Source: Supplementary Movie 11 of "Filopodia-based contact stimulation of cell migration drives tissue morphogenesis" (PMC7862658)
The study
The authors culture pupal Drosophila testes outside the animal, from about 33 h after puparium formation, and film nascent muscle cells (myotubes) as they migrate as a sheet over the testis surface. They use genetic, drug and laser perturbations to ask how cell contacts, adhesions and the actin cytoskeleton contribute to this migration.

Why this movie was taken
It belongs to the part on N-cadherin, a cell–cell adhesion molecule made by these myotubes. No knockdown or drug is mentioned for this movie. Cells express N-cadherin tagged with GFP (green) and LifeAct-RFP, which labels filamentous actin (magenta); overlap looks white. It is a single-panel close-up made by live fluorescence microscopy. The printed clock runs from 0 to 810 s over 28 frames, so about 30 s per frame. Scale bar 10 µm. The driver line and the orientation of the testis in this view are not stated.

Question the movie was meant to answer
Where is N-cadherin located in migrating myotubes, and does its distribution change over time?

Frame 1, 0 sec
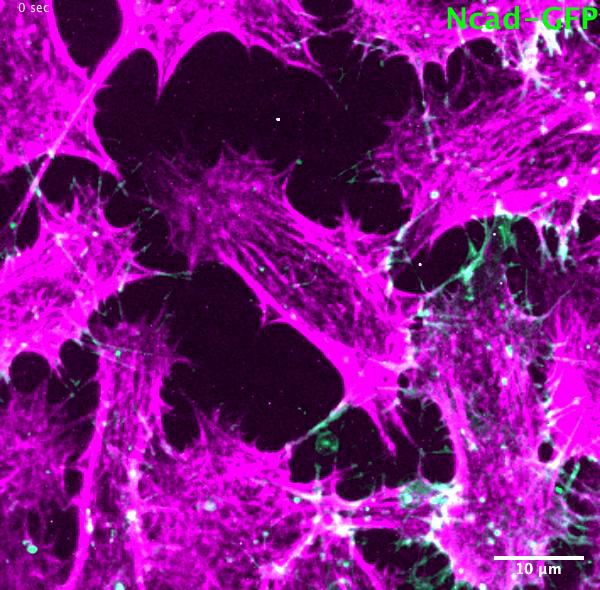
These are nascent myotubes, the muscle precursors that crawl over the pupal testis as a loose sheet and will later form its muscle coat. Each cell pulls on the substrate through actin bundles and protrusions while staying tethered to its neighbours. N-cadherin probably provides much of that tether: classical cadherins bind their counterparts on the next cell and connect through catenins to actin. Such a sheet must hold together yet keep exchanging contacts, so the question is whether N-cadherin sits in stable junctions or is continually redistributed.

At the start, the cells are spread and connected only in places, separated by large gaps. Long parallel actin bundles run through the central myotube toward a broad, spiky edge facing open space, while concave, actin-rich borders elsewhere suggest tension between attachment points. N-cadherin is concentrated where cells meet, in broken, toothed seams with actin, notably between the central myotube and its neighbour, and along thin bridges spanning gaps. Most smooth free edges carry little. It also marks fine processes extending into gaps, which could be exploring filopodia or remnants of earlier contacts. Bright puncta within the cells are probably vesicles carrying cadherin to or from the membrane. One frame cannot show turnover or migration direction.

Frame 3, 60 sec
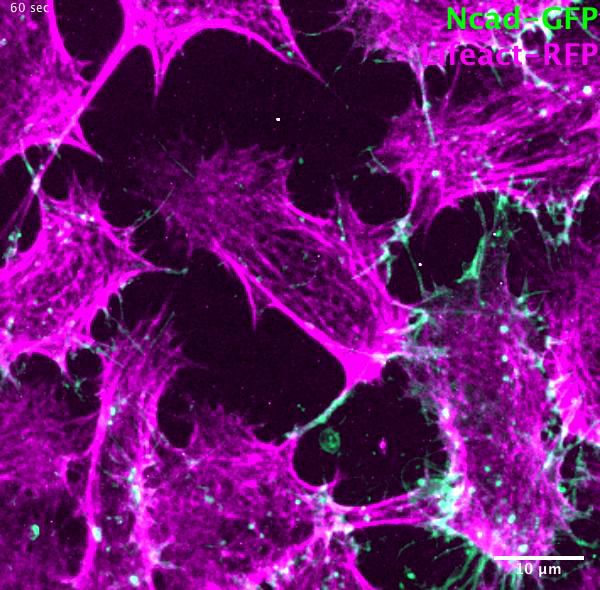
The sheet is remodelling its contacts within a minute, and N-cadherin changes with them while staying concentrated at the links. Between the central myotube and its neighbour, the contact has narrowed: the actin-rich border that closed the gap above it has gone, leaving an N-cadherin-bearing thread across the opening. Below, the central cell has withdrawn its two actin-rich tails, the gap there has widened, and a small actin-positive scrap remains where a tail had been, suggesting that its tip tore off.

The upper cell is also drawing its actin-filled margin off the neighbour's apex, by about 2 µm, leaving separate N-cadherin-rich strands across the new space. The strands are probably retraction fibres, membrane still held at adhesive points after the cell edge has pulled away. The neighbour stays attached there by a thin neck, faintly N-cadherin-positive and poor in actin. Contractility probably drives this, although local actin disassembly could also loosen the edge. Not every link is changing so quickly, since the thick N-cadherin bridge below the central myotube persists. The central cell's broad, spiky front has gained only about 1 µm, so junction remodelling here outpaces its advance.

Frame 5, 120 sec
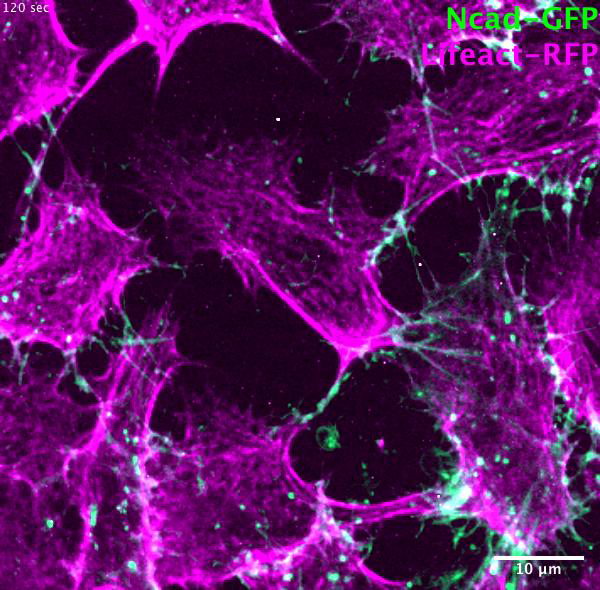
The contact between the central myotube and its neighbour is collapsing from a broad seam to a focused anchor. Its separate N-cadherin teeth first draw together, then by 120 s they meet at one node, from which straight strands carrying N-cadherin and some actin fan out across the neighbour. The fan points to tension converging on the remaining adhesions, though the strands could belong to either cell.

Other links are thinning too. The bridge below the central cell has become slender and beaded as the lower cell's corner rounded into a concave, actin-lined edge, so its earlier stability was temporary. In the far upper cell pair, one actin-rich margin has retreated, exposing N-cadherin threads. The thick strand between neighbour and upper cell has also dwindled, while puncta persist along the upper cell's edge. This favours retraction fibres over new protrusions. The N-cadherin cluster where actin cables join the neighbour persists, so contacts remodel at different rates.

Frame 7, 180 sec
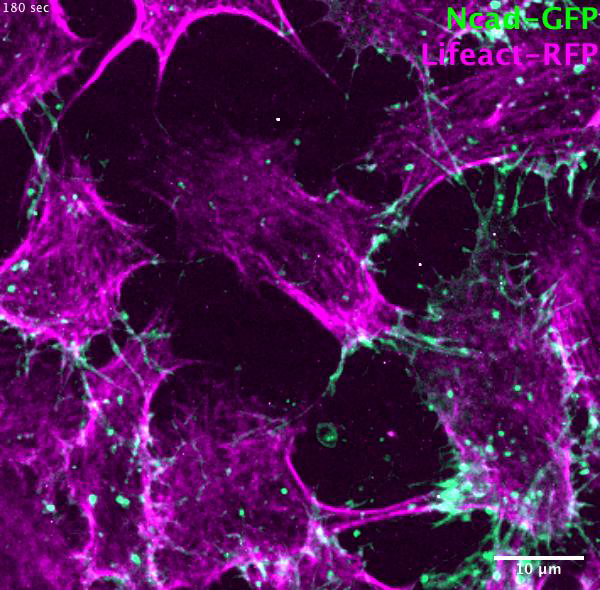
The link between the central myotube and the lower cell is failing, showing that a thick N-cadherin bridge can be reduced to a thread within a minute. The central cell's actin-filled tip withdraws first as its rear moves up by nearly 2 µm; by 180 s the bridge is an N-cadherin stub on that cell, with only a faint thread continuing toward the lower cell. Most visible cadherin therefore stays on the central cell's side, where it could be endocytosed or reused.

The anchor on the neighbour did not remain a single node. It has opened into fewer, brighter strands that extend from the central cell's rear over the neighbour, making trailing fibres of the central cell more likely. The actin cable along that cell's lower edge has splayed into several bundles; LifeAct is fading in every cell at a similar rate, probably by bleaching, so lower brightness alone does not show that the cable is weaker.

Meanwhile, the left cell makes only a brief contact with the central cell: N-cadherin-bearing processes from the two met across the gap at 150 s, and by 180 s the link is already a faint string of beads. The neighbour's cluster at the lower actin cables persists but has become more finger-like.

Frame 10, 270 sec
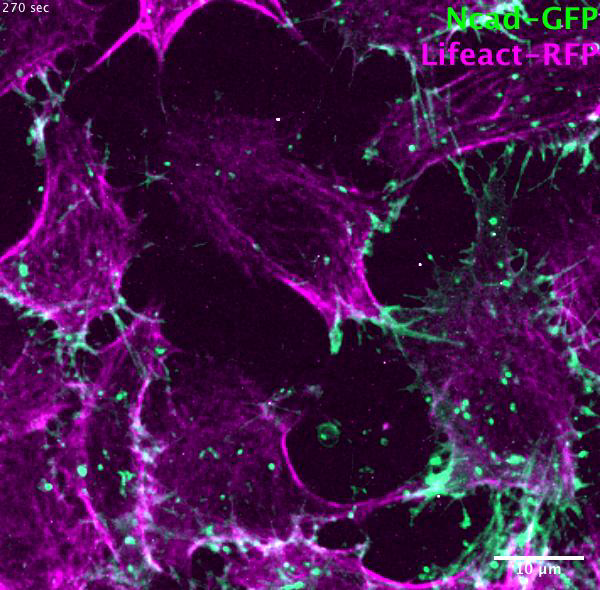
The sheet is moving, and the central myotube's release from the lower cell is part of that advance. Its spiky front and its rear have each shifted by roughly 2.5 µm since 180 s in the direction the front faces, against less than 1 µm for the actin scrap left in the gap. The thread to the lower cell still spans the gap at 210 s, breaks by 240 s, and the stub shortens into a thick N-cadherin club at the central cell's rear, so most cadherin is gathered rather than left behind. The lower cell's corner keeps a few N-cadherin fragments while its own front creeps forward. The left cell's thread has broken into fragments as that cell shifts along with the sheet.

The neighbour is releasing its rear in the same way. Its lower actin border lifts in the direction of the general advance, exposing a dense brush of N-cadherin strands toward the cell behind, while its seam with the cell beyond opens into separate cadherin-rich clubs. The cluster on the actin cables draws into a compact wedge about 4-5 µm long, probably because tension gathers adhesions onto fewer attachments.

Large N-cadherin puncta group near the neighbour's rear edge at 240 s, then disperse, consistent with endocytosis, though uptake itself is not visible. The anchor fan behind the central cell persists, still rearranging.

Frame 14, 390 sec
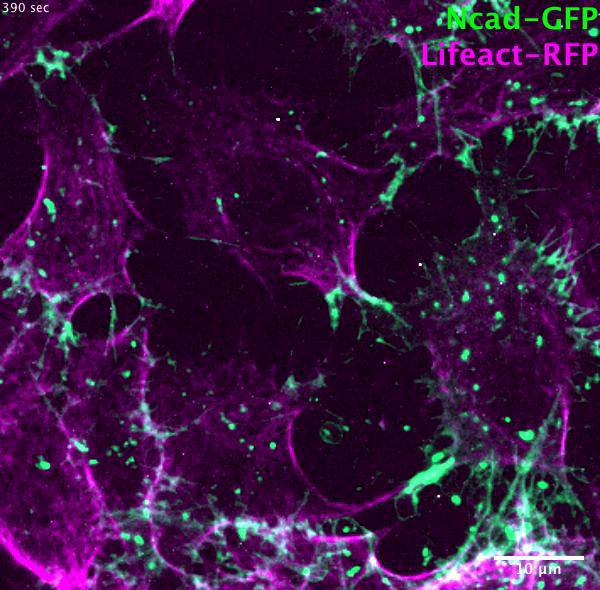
The central myotube is narrowing its hold on its neighbour as it moves on, by roughly another 2 µm, and its retracting fan settles whose strands they were. They still lie over the neighbour at 300 s, shorten into a branched stub by 330 s, then gather into an N-cadherin-rich club on the central cell's rear, with a few fine threads still reaching the neighbour. They were therefore probably its trailing fibres. As at the lower cell, most visible cadherin goes with the cell that is moving away.

Behind the neighbour, an actin-rich follower cell pushes into the space it is vacating, and the dense N-cadherin brush now lies between them as a mesh joining the follower's margin to the neighbour's rear. A straight N-cadherin process runs from this mesh over the neighbour; whether it is growing or being exposed by rear release is unclear.

N-cadherin elsewhere is consolidating rather than disappearing. The teeth beside the central cell's rear draw into a thick link with the upper cell, the far-left contact condenses from a mesh into a compact cluster, and the wedge on the lower cable lengthens to about 7 µm along the cable's axis. That alignment suggests cadherin clustering under tension, but the cable's weaker LifeAct is no evidence of actin loss, because the signal fades across the field.

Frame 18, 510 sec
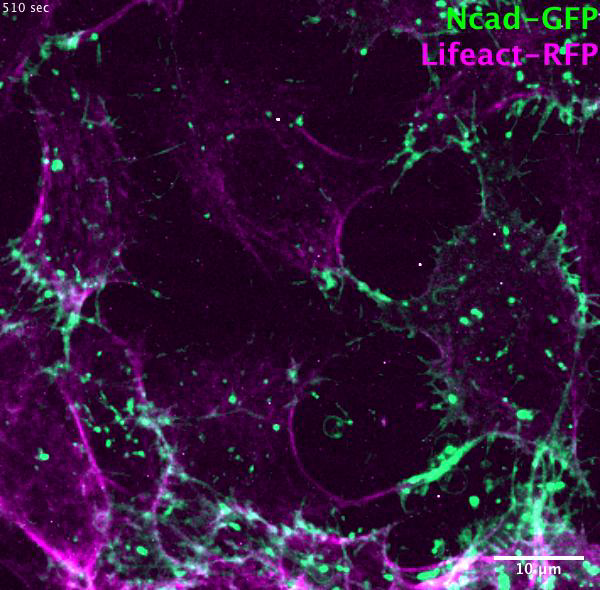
The neighbour is being reduced to a few tethers, with N-cadherin drawn into them as its rear is carried forward. Its lower border has moved up by about 5 µm since 360 s, clearing the gap above the dense cadherin mesh and leaving an arched strand by 480 s that joins the mesh to the wedge on the actin cable. The wedge lengthens into this arch, to about 8 µm, fitting cadherin stretched and aligned under load, though tension is not measured. The broad connection to the upper cell likewise narrows to one main thread, while teeth along the neighbour's far side gather into a more continuous seam.

The central cell keeps hold of the neighbour: its rear club still reaches it as a beaded N-cadherin link. Its thick link to the upper cell is the shorter-lived one, balling up by 450 s, then splaying into branches mostly on the upper cell as the central cell's corner recedes. Behind the lower and left cells, N-cadherin spreads from a seam into a network over overlapping margins, so cadherin contacts build up there while those in the more open part of the sheet thin.

At the far left, the small gap opens and the contact tightens into an actin-rich node.

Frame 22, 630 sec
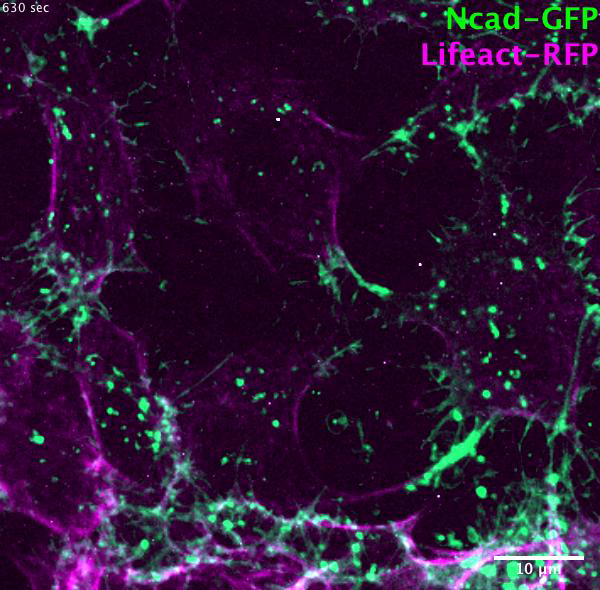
The neighbour's two links to the cells ahead of it are stretched thin, and in each the dense N-cadherin ends up on the cell ahead. Toward the upper cell, the thread separates into a thick cord on the upper cell and a very faint cadherin strand that still runs down to the neighbour's apex, so the contact is weakened rather than clearly broken. The central myotube's beaded link forks but holds until 600 s, then by 630 s has recoiled by about 3 µm into a shorter, thicker club on that cell's rear. Such a jump within 30 s suggests that loaded attachments gave way, although the club's tip still faces a faintly labelled extension of the neighbour. Strands from the neighbour's lower corner to the mesh also dwindle to a few threads converging on a node.

The wedge behaves differently. By 540 s its arch is lost and its upper end looks frayed, as if a loaded attachment had slipped; it then thickens and by 630 s meets the neighbour's actin rim again. Cadherin clusters can therefore probably survive partial release and re-engage.

The neighbour's rear has almost stopped advancing by now. The far-left node loosens into a finger-like network, suggesting relaxation or renewed exploration; its lower LifeAct signal could be bleaching.

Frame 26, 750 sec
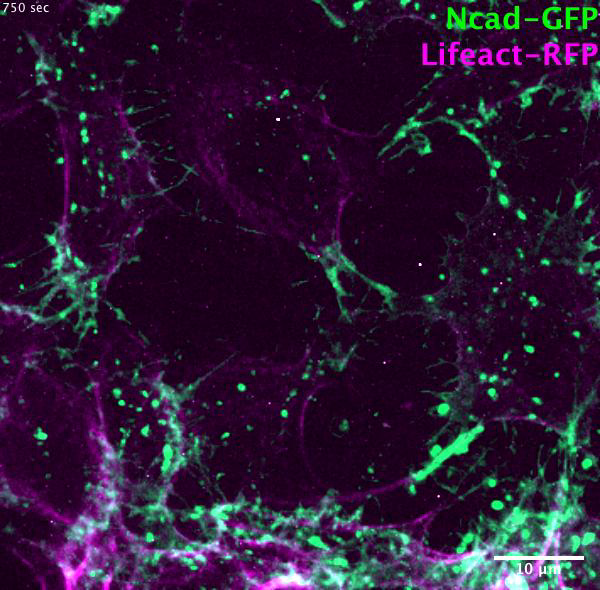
The sheet is now reloading links as well as losing them. The upper cell's separate N-cadherin clusters merge into a cord that by 720 s runs down to the neighbour's apex along the course of the faint strand that had persisted there. Bright cadherin bodies on the neighbour's side come to lie against the lower end of this cord, so cadherin from both cells may be feeding the contact, though their delivery into it is not seen. The left cell sends N-cadherin-bearing processes across the gap toward the central myotube, where one joins a forked cadherin piece already lying in the space. The newly extended part is probably exploratory; the piece it meets could be an older fibre.

Meanwhile, the far-left network pulls clear of the cell beneath, keeping its cadherin fingers, and the neighbour's threads to the mesh thin and rearrange. Further down, N-cadherin gathers along an actin-rich seam that carried little at 630 s, suggesting junction reinforcement, and the network along the lower margins becomes denser still.

The central cell's rear club splays into a fork whose tip stays close to the neighbour, keeping that contact possible. The wedge, now about 9 µm long, stays dense between the neighbour's rim and the actin cable, consistent with a long-lived, load-bearing attachment.

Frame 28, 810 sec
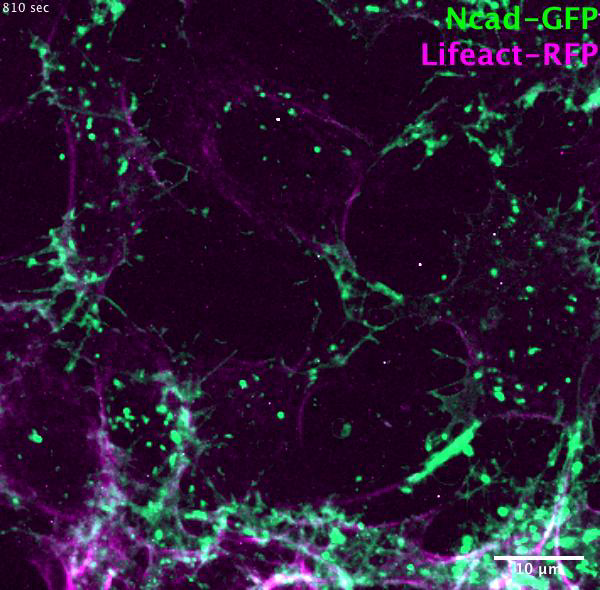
The myotubes keep losing and regaining contacts to the end, and links that looked settled a minute ago have changed again. The upper cell's cord toward the neighbour breaks into separate clusters and beads by 810 s, with only a faint strand between them, so its reloading was brief. The left cell's long processes toward the central myotube also shorten into a small loop, leaving an N-cadherin fragment in the gap, as expected of probing that finds no lasting partner.

Below the central cell's rear, N-cadherin strands from its fork and from the lower cell's edge now join in a branched thread, probably rebuilding the contact lost by 240 s. The upper cell's strands likewise meet the central cell's actin corner.

The wedge remains dense along its cable, beneath a webbed corner of the neighbour. Over 13.5 minutes, the tracked cells have shifted together by roughly 7-11 µm relative to debris in the gap, in the direction the central cell's front faces. N-cadherin meanwhile concentrates at contacts and trailing processes but is continually redistributed, which could let the sheet stay connected while it moves; this movie does not test that function.

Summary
Nascent myotubes form a loose sheet that advances while its N-cadherin links are stretched, lost and reloaded. The tracked cells moved in a shared direction, the one the central myotube's spiky front faces, by roughly 7-11 µm in 13.5 min relative to debris in the gap (about 0.5-0.8 µm/min). If that debris marks the substrate, this is migration, though some shared tissue movement cannot be excluded. At 0 s the central myotube met its neighbour along a broken, toothed seam. By 120 s this seam had collapsed to a node with fanning strands, which gathered into a rear club by 390 s. The club's beaded link held until about 600 s and had recoiled about 3 µm by 630 s. The bridge to the lower cell broke between 210 and 240 s, but a branched thread spanned that region again by 810 s. The neighbour's link to the upper cell thinned to a faint strand around 600 s, was reloaded as a cord at 720 s and had beaded by 810 s. The neighbour's rear advanced about 8 µm from 180 to 540 s, leaving a cadherin mesh toward the follower cell. One wedge on an actin cable lasted throughout. Contractility probably drives much of this. LifeAct fell to about a third across the field, probably mainly by bleaching, so late actin loss cannot be judged from brightness.

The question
N-cadherin concentrates at cell–cell contacts: toothed seams, bridges, nodes and clubs, plus fine trailing or probing processes and intracellular puncta. Many smooth, actin-rich free edges carry little (0 and 120 s). Its distribution changes continually, within 30–60 s at some contacts and over minutes at others (120, 180, 240, 390, 630 and 810 s), while the wedge persists. Its signal roughly doubles along the lower margins, where cells overlap in a dense network, but stays nearly level elsewhere, so the gain is local; cells entering the view contribute to it. The movie clearly answers where N-cadherin is and whether it redistributes. It only partly shows how: moving structures cannot separate lateral clustering, endocytosis, new delivery and membrane retraction. It does not test whether redistribution is needed for migration. In the study's N-cadherin RNAi film (Movie 12), leading cells look more isolated but the sheet still advances, which suggests a role in cohesion more than in movement itself; that is one pair of testes.

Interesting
1. The wedge lengthens along its actin cable from about 4 µm at 240 s to about 9 µm by 810 s and outlasts other links. It could be a load-bearing junction reinforced by tension. The persistence is clear, the mechanism a guess. Cut the cable by laser, measure recoil, and follow N-cadherin and α-catenin or vinculin; FRAP would test its stability.

2. When a link is stretched by the advance, its dense N-cadherin often ends up on the cell ahead: on the central cell at 240, 390 and 630 s, and on the upper cell as the neighbour's thread thins from 540 s. The mesh behind the neighbour, left mostly toward the follower, is an exception. Trailing fibres may carry cadherin forward for reuse. I am moderately sure, because membrane ownership is uncertain; label adjacent cells' N-cadherin differently in mosaics.

3. Compact N-cadherin puncta increase by about half across the field by 270 s and change little afterwards, with no steady rise in the neighbour. Junction loss may feed endocytosis, but secretory vesicles, focus, display scaling, cells entering the view or light stress could contribute, so confidence is low. Image Rab5 and Rab11, block dynamin with *shibire^ts*, and repeat at lower exposure.

